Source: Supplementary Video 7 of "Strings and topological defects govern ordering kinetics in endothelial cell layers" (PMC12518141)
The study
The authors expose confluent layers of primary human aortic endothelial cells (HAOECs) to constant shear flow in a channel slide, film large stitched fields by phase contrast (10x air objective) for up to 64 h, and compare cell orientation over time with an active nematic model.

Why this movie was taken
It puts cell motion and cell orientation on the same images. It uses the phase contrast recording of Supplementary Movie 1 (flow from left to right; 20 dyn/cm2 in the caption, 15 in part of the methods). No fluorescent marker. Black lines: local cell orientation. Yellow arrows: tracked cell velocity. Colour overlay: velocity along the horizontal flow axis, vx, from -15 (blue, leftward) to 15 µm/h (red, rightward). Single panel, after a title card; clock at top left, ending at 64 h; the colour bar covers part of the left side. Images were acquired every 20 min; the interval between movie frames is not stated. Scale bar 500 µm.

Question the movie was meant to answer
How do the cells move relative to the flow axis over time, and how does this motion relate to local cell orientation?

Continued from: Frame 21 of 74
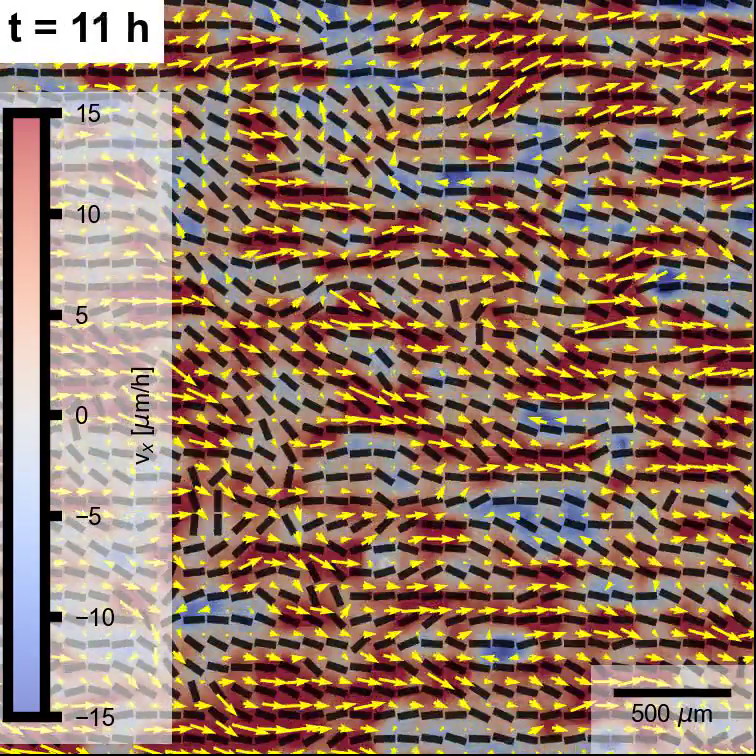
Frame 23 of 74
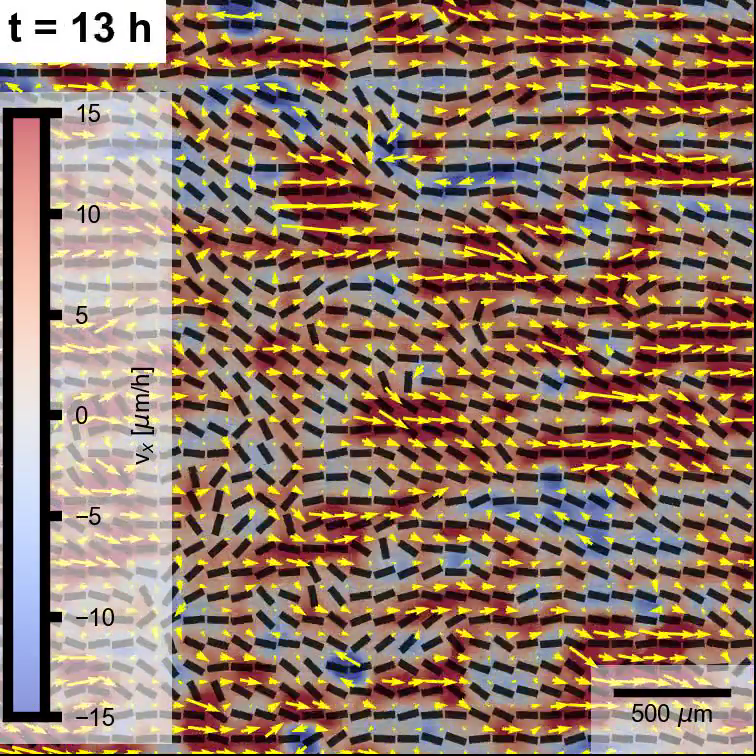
The endothelial layer is still biased downstream, but its fast crawling has thinned, especially in the lower field, so two more hours of shear have not steadily strengthened the bias. The oblique patch upstream of the centre has also slowed, while most of its axes remain tilted, again showing orientation outlasting motion.

The upstream patch below the centre has lasted through 13 h and extended somewhat downstream. Many cells there still head backward along the same oblique axes, so this reversal was no momentary fluctuation. The upstream stream above the centre has persisted and lengthened too. Neighbours probably stabilise this minority polarity through junctional coupling, though nothing here shows the molecules.

A fast downstream group now ends abruptly near that stream, among steep axes already present at 11 h. Some fast regions have straight edges across the flow, so stitching may sharpen these contrasts.

The steep central cluster changes shape but persists, consistent with a defect. It is no longer isolated: steep axes are becoming commoner again, from about 4 to 7% since 10 h, so alignment has begun to slip while the flow is nominally unchanged.

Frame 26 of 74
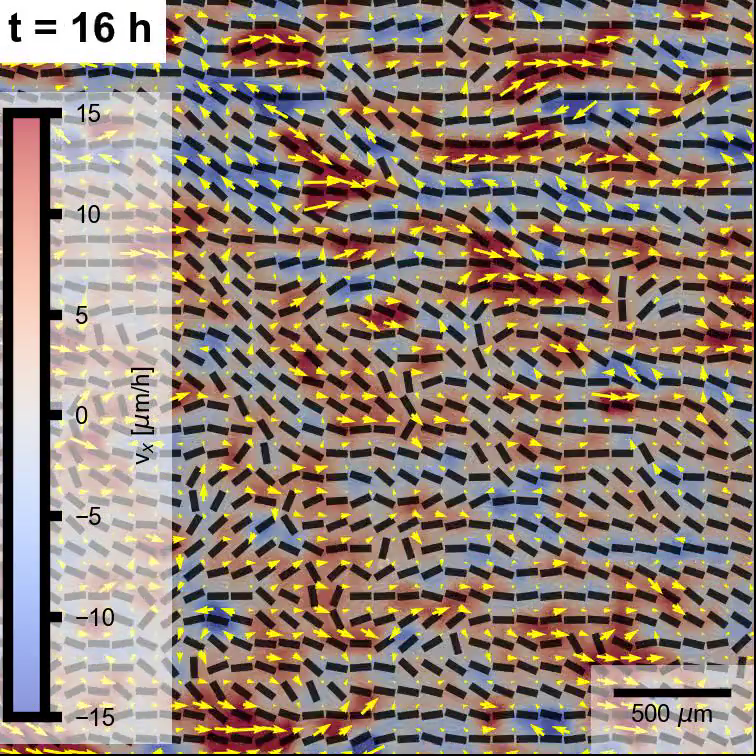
The endothelial layer has lost much of its downstream crawling over these three hours: fast streams survive as short, separate groups among slow cells, and the median has halved from about 5 to 2.5 µm/h. The decline was uneven. Near the centre, cells surged diagonally downstream along their oblique axes at 14 h, then slowed by 16 h while most axes stayed tilted. Protrusive polarity or traction has probably fallen faster than stress fibres and junctions remodel; rising contact inhibition is another possibility. A shared sideways drift, which reversed after 14 h, may exaggerate that surge.

Upstream movement has not declined everywhere. A group above the oblique patch has widened and heads backward along tilted axes, beside a persistent fast downstream group. The upstream stream above the centre also persists, but the patch below it has mostly slowed, so my idea that neighbours stabilise reversed polarity does not hold equally everywhere.

A downstream stream right of centre now ends at a few crosswise cells, whose steep axes have persisted since 14 h, perhaps obstructing it. Across the layer, alignment is still slipping: about two thirds of axes lie within 30° of the flow, against more than three quarters at 7 h, so the slower sheet is also a less ordered one.

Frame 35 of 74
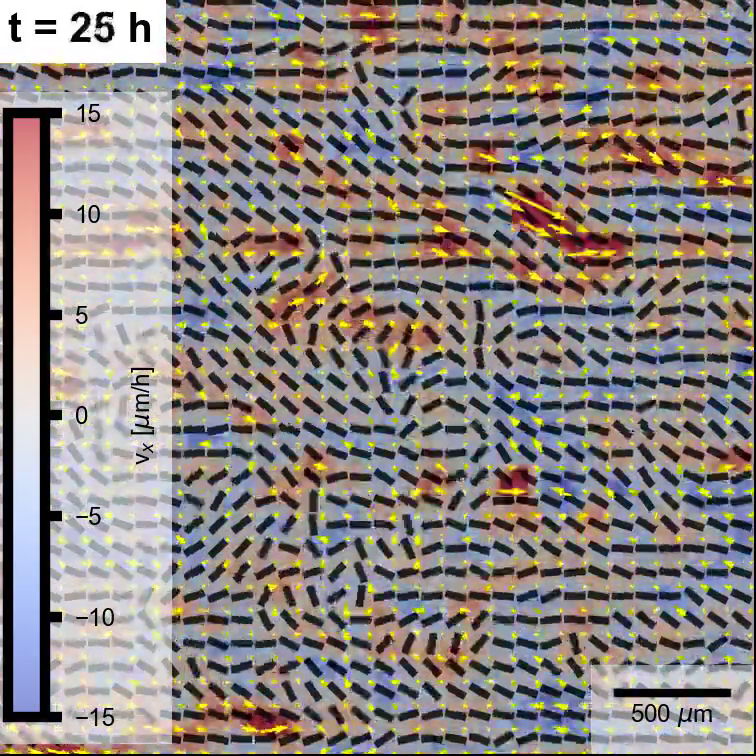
The endothelial layer has become much slower and has also lost the order it gained early on. Steep axes have climbed back to about 13%, close to the 15% of 0 h, and only 57% of axes now lie within 30° of the flow, against 77% at 7 h. Crosswise clusters have multiplied, mainly in the lower field and around the centre, and the companion orientation map of the same cells shows defect pairs increasing again. In active nematic theory, stresses along the cell axes can bend an ordered layer and create such pairs; a preference for oblique axes competing with the flow axis is another possibility.

Fast downstream streams survived to about 19 h, then became sparse by 21 h. The upstream stream above the oblique patch outlasted them, weakening only after 23 h, so strong motion in both directions declines. Cells probably generate less net traction, though neither traction nor density is visible here.

The remaining order is skewed. Oblique axes leaning to the right of the flow now make up nearly half the field. Near the centre, axes arch over a steep, fan-like cluster while cells keep creeping downstream along the arch from 21 h, a lasting distortion that may contain a defect.

Motility is not lost: one group above and downstream of the centre now runs fast along its tilted axes. The crosswise cells right of centre have gone without its stream recovering, which weakens my obstruction idea.

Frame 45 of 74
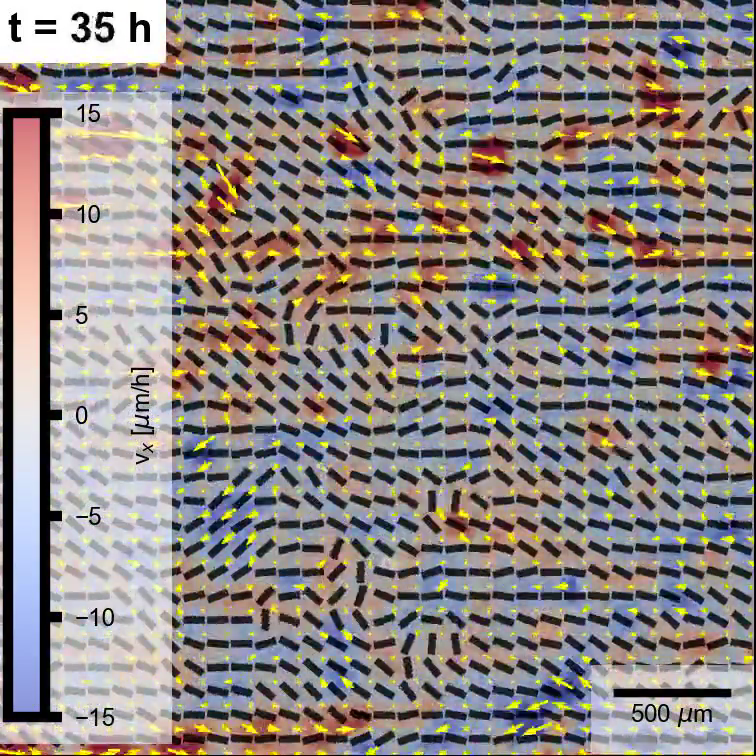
The endothelial layer has stayed mostly slow, with almost no net motion along the flow from about 27 h, but one region kept crawling: downstream groups above the centre kept re-forming in roughly the same band from 25 to 33 h, then broke up by 35 h. Many follow oblique axes that persist there, so stress fibres and adhesions probably preserve a path that successive cells use. My picture at 25 h of both polarities declining was too simple, because activity has become concentrated locally. Isolated, very fast arrows that last one frame are probably tracking errors.

Below that band, weak upstream creep has prevailed for hours. In a tilted patch in the lower field, cells creep backward diagonally throughout most of this interval and move most clearly at 35 h, along axes already present at 25 h.

Alignment passes its low point and begins to recover: steep axes fall from about 13 to 8%. The steep column right of centre lasted to about 30 h, then tilted and largely disappeared by 35 h, and crosswise axes in the lower field are fewer. Slow junctional and cytoskeletal remodelling between neighbours may be relaxing these distortions, although steep clusters and broad oblique patches remain.

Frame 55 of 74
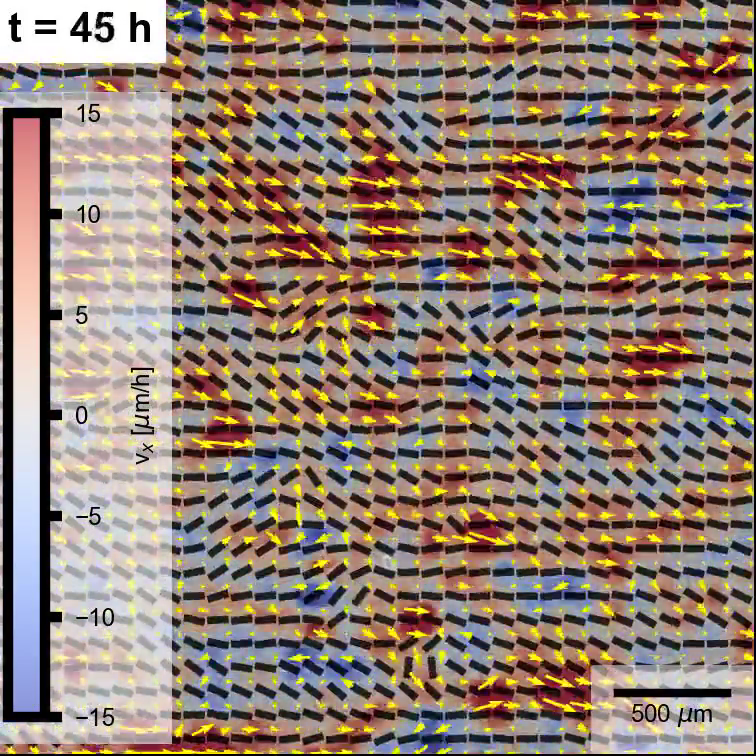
The endothelial layer has regained part of its downstream crawling, so the earlier slowing was reversible, and a one-way maturation of junctions or crowding cannot explain it alone. Revival was patchy: fast groups came and went from 37 to 43 h, mostly in the band above the centre, then became more widespread by 45 h, when the median reached about 3 µm/h, still under half the 9 h value. Protrusion and traction probably reactivated locally under nominally unchanged shear. A shared image offset could add to the weak downstream motion of slow cells, but not produce the upstream group still opposing its neighbours on the downstream side.

In the lower field, the cells creeping backward along the tilted patch slowed after 35 h. Near the downstream end of the bottom edge, where cells headed upstream at 35 h, others now crawl fast downstream on similarly oblique axes, again fitting a lasting axis with reversible polarity.

Alignment improves markedly: three quarters of axes lie within 30° of the flow, against 62% at 35 h, and steep axes have almost vanished as clusters shrink or tilt, probably through slow remodelling between neighbours. Order thus recovers alongside motion. One fan-like cluster near the bottom persists, and oblique patches remain, so faster crawling has not required a uniformly flow-aligned sheet.

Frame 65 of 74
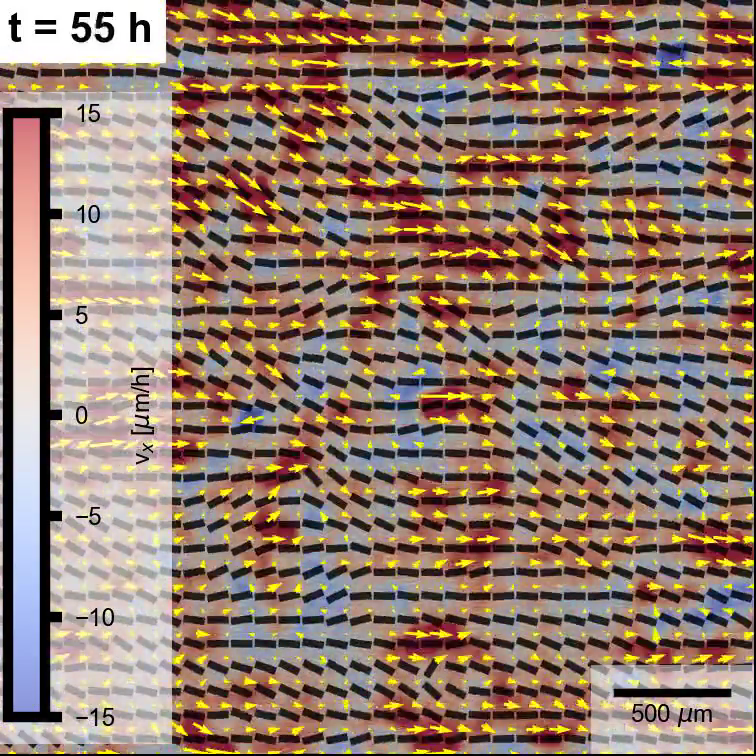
The endothelial layer extends its downstream crawling as upstream groups shrink and become short-lived. The group opposing its neighbours on the downstream side weakened by 47 h and was gone by 48 h; another appeared beside a fast stream above the centre at 53 h, but had faded by 55 h. Protrusive polarity is probably becoming more uniformly downstream under shear, though still reversible. Image offset may add to the slow cells' motion, since their sideways component still flips.

Fast streams keep re-forming in the band above the centre. At 53 h one bent diagonally where the axes tilt, and at 55 h cells farther upstream move along oblique axes, again suggesting that shape steers traction.

The steep cluster near the centre has relaxed into milder tilts, and the fan near the bottom, steep through 48 h, has shrunk to a few oblique axes. Neighbouring cells are probably resolving these distortions by remodelling stress fibres and junctions, or by exchanging places. Alignment therefore improves alongside faster crawling, but broad oblique patches remain.

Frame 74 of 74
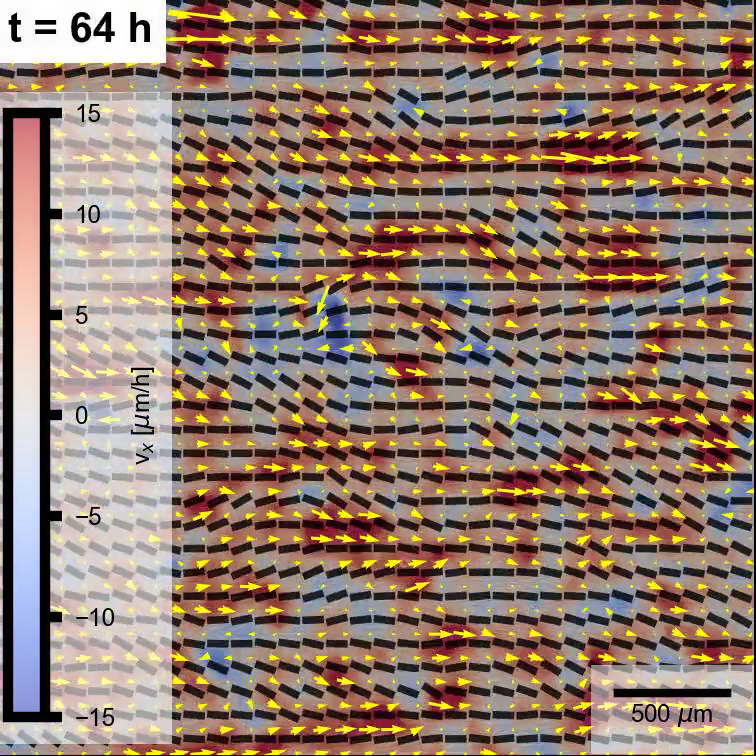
The endothelial layer ends with downstream crawling dominant but still patchy. Fast streams kept dissolving and re-forming above the centre, and a weak upstream area in the lower field around 59 h had mostly gone by 61 h, so shear probably biases polarity through repeated local reactivation rather than locking every cell.

Upstream of the centre, a slow patch at 63 h shows backward motion at 64 h, with a few arrows cutting across axes that lie near the flow. In the companion velocity map the strong signal lasts a single 20-min step, so it could be neighbours exchanging places or, just as well, a tracking error, rather than a lasting reversal.

Cell axes change less than motion, but they have reached their best order of the recording: about 90% lie within 30° of the flow, and steep axes are essentially gone. The last steep axes of the fan near the bottom, still present at 61 h, have relaxed. Remaining oblique patches lean mostly the same way, and several streams still bend along them. That lean was absent at 0 h, averaged about 17° near 30 h and is now near 8°, so a tilted camera alone cannot produce it; neighbour coupling, perhaps with intrinsic cytoskeletal handedness, may maintain it. After 64 h, cells mostly share the flow axis and downstream direction, without uniform order.

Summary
Aortic endothelial cells sense shear and pull on neighbours through junctions, so shape and crawling can spread through the sheet. The molecules are invisible here; their roles come from other work. At 0 h about 60% of axes already lay within 30° of the flow, while patches crawled both ways. Two processes then ran in three phases. Over 0 to 9 h, cells became biased downstream (median from about 2 to nearly 7 µm/h) and aligned with the flow, steep axes falling from 15 to 5% by 7 h. From about 10 to 25 h, order was lost again: steep axes and defect-like clusters multiplied, axes leaned increasingly to one side, and crawling slowed, with almost no net motion around 27 to 33 h except in a band above the centre. From about 35 to 64 h, steep clusters relaxed, about 90% of axes came within 30° of the flow, and patchy downstream crawling returned at 4 to 5 µm/h. Cell axes usually outlasted velocity, increasingly so with time, perhaps because stress fibres and adhesions turn over more slowly than protrusions, although some axes turned within an hour.

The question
The movie answers well for motion, partly for cause. Cells moved mainly along the flow axis: mixed at 0 h (frame 10), biased downstream from 1 h (frame 11), strongest at 9 h (frame 19), weaker at 16 h (frame 26), without net direction near 30 h (frame 40), and mostly downstream at 64 h (frame 74). Fast cells ignored their local axis at 0 h, but from about 5 h they usually followed it more often than chance, including on oblique axes (frames 17, 19 and 65), and one patch reversed on an unchanged axis (frame 21). Orientation therefore probably guides motion without setting its direction or speed. The net downstream motion is probably real: in the phase contrast recording cells advance downstream while a persistent debris spot shows no lasting drift over 64 h. The companion velocity map of the same cells shows the same pattern with near-zero average, apparently because its mean was subtracted. Hourly sideways flips are small and probably registration. Late fast patches often fail to last 20 min, so some may be tracking noise. With no no-flow control, shear cannot be shown to cause either change.

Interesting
1. Alignment rose, fell back almost to its starting level by 24 to 27 h, then rose to its maximum, under unchanged nominal shear; net crawling fell and recovered with it, reaching its minimum a few hours later. The companion orientation map shows defects falling, rising and vanishing over the whole channel field, so this is not local. Active stresses that bend an ordered layer, competing preferred axes, or changes in density or medium could explain it. I am confident of the sequence, unsure of its cause. Replicates with density counts, traction microscopy and monitored flow would test it.

2. Upstream groups moved beside downstream neighbours, notably at 5 and 16 h, and one patch reversed between 10 and 11 h while its axes stayed about 20° from the flow. Polarity may switch ends while the axis persists. I am confident about the opposed motion, less about individual reversals. Single-cell tracking with Rac and Golgi reporters could distinguish reversal from cell exchange.

3. Axes developed a shared lean to the right of the flow, looking downstream if the images are not mirrored: absent at 0 h, about 17° near 30 h, about 8° at 64 h, and present across the full field. Its change over time rules out camera tilt alone. Other endothelial cells show a clockwise or rightward bias on micropatterns (PMC6527183), so handedness is possible, but channel geometry or secondary flow could also act. I have low confidence in handedness. Replicate channels, reversed flow and actin or formin perturbation would test it.

